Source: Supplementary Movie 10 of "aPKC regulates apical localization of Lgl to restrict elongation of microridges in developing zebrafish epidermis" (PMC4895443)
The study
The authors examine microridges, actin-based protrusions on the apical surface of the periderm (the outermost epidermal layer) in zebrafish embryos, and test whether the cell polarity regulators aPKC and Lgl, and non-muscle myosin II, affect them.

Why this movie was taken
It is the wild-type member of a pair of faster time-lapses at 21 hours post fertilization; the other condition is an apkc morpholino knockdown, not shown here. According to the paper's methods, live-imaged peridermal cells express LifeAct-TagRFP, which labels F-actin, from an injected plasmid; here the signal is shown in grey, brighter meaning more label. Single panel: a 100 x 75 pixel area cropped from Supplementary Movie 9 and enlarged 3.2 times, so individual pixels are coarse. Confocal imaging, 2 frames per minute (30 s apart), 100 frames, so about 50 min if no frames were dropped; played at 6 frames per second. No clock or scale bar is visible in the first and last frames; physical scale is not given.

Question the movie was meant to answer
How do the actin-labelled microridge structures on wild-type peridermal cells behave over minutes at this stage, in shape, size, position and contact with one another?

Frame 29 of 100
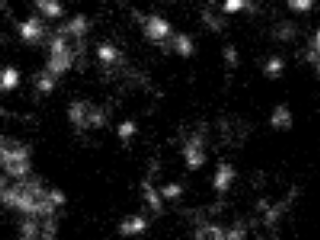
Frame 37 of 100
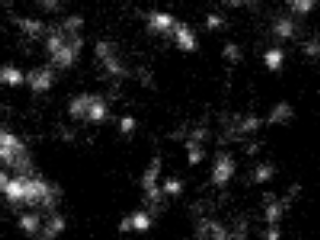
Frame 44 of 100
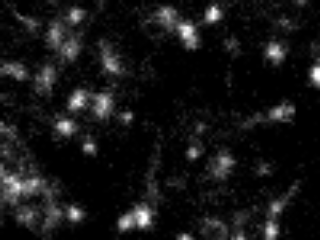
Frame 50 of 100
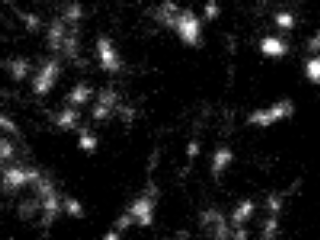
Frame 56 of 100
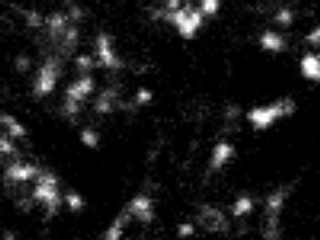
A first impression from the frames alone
Long-lived small actin ring with a dim centre among short-lived pegs. From about frame 26 to 82 (some 28 min) a dim rim around a dark centre stays recognizable and moves with the cell, while brighter neighbours appear and vanish. Its rim weakens and recovers around frames 62-74 without closing, and it ends as diffuse haze, not as a bright focus. The background describes pegs and ridges, not stable rings. Inference: it could be an actin collar around a membrane pit or a secretory or endocytic vesicle, a footprint of something on or under the surface (for example the apex of an underlying or intercalating cell), or a circle of pegs.

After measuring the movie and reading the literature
Lasting tiny actin ring among flickering surface spots
On one young zebrafish outer skin cell, a small ring of actin with a dim centre rides on the cell surface for about half an hour without closing, while most bright actin spots around it last only minutes; a second, similar ring lies in the same cell, and what either surrounds is unknown.

What cannot be tested comes first: there is no z-stack, membrane or cargo marker or physical scale, and no second cell shows the structure. The count is two clear rings in one wild-type cell of one recording, and none recognised in three other recordings, two of them too slow and too sparsely sampled to exclude it.

The ring itself is real. Its dim centre and rim are visible from frame 26 to at least 86. In registered averages the centre lies 20 to 40 grey levels below the rim in every block to frame 90, with a radius of 8-10 display pixels. None of 150 randomly seeded tracks reached its ring score (0.63 against at most 0.32) and none matched jointly on dip, evenness and outer contrast. The dip alone was matched by 3 and the evenness alone by 14, and the ring had been preselected. It rides with the cell surface (-41 against -44 px). Bright spots around it have a median track of 5.5 min, although 7 of 160 last as long as the ring and linking breaks shorten others. So the half-hour persistence is unusual, not unique.

The parent movie shows a ring at the extrapolated position in frames 1 to about 9, then hidden by the drawn box; a life beyond 40 min is an inference. A second ring in the same cell is clear for 18 min. It then loses its dip among bright pegs in frames 51-74 and is seen again; its tracking score alone is no better than 17 of 150 random tracks. I therefore treat it as support for the shape, not for the long life.

The ring weakens slowly rather than closing. A bright peg appears on its lower side near frame 94, so 'ends as haze' is approximate.

I favour an actin shell or collar around a stable round membrane feature, about 40%. Apical endocytosis and endosomes are known in this tissue, but actin coats on secretory vesicles contract and these rings do not. An imprint of a particle or neighbouring cell, a flat podosome-like ring, and a peg circle remain open. The paper's text, Figures 1 and 4 and Supplementary Figures 5 and 8 show only pegs and ridges. The nearest paper opened, PMC6704121, describes actin punctae and vesicles at microridges, not lasting rings, in the passages read. What is left as new is small: one cell's non-closing actin rings of unknown identity.

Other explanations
(1) Imprint of something touching the surface (attached particle, underlying or intercalating cell, axon). About 0.22. For: dim, fixed size, rides with the cell. Against: both rings lie inside the cell, unlike the bright junction-vertex ring in the apkc morphant. Untested: needs a second channel.
(2) Flat hollow microridge precursor or podosome-like cortical ring without a membrane feature. About 0.2. For: pegs and ridges share the plane and touch the rings. Against: ring 1 outlasts most pegs.
(3) Circle of separate pegs or a looped ridge. About 0.13. For: most automatic ring candidates are this; ring 1's rim is uneven; 7/160 spots last 60 frames or more. Against: continuous rim in registered averages, 0/150 joint null matches. About 6 native px across cannot exclude it.
(4) Single organelle (cilium base, division remnant). About 0.04. Two rings in one cell argue against it.
(5) Noise, drift or scaling artefact. About 0.01, rejected by checks.

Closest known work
Nearest opened: PMC6704121 (opened, searched passages). Same: periderm F-actin punctae as microridge precursors, and vesicles at microridge bases in EM. Differs: no live ring of fixed radius in the passages read. What is left as new: one cell with two small, non-closing actin rings, one measured for about 32 min. Also opened in passages: PMC4169241 (periderm apical endocytosis, endosomes, myosin Vb; no actin rings followed), PMC4309568 (live microridge dynamics; no rings in passages), PMC4359923 (actin coats on fused lamellar bodies in lung cells; same geometry, but they contract), PMC8034978 (EVL cytokinetic rings and apical bridges; tied to division). Abstracts only: PMC7616836 (macropinocytic cups and rings), PMC12185762 (epithelial apical macropinocytosis), PMC10501449 (fusion pores that stabilise), PMC7535935 (keratin in microridges).

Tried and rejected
Unsupervised ring counts in Movie 9 and the morphant were not specific: seeds at ring-score peaks also ran long (median 56 and 52 frames), and averages showed peg circles, cell-border lattices, ridge loops and the drawn box; not used as counts or for comparing genotypes. An unbroken 40 min life for ring 2 was dropped: its dip vanishes in frames 51-74 and 17/150 random tracks score as high. Global phase correlation gave a smaller drift than local matching; local used. The first crop placement lacked the right scale and was redone.

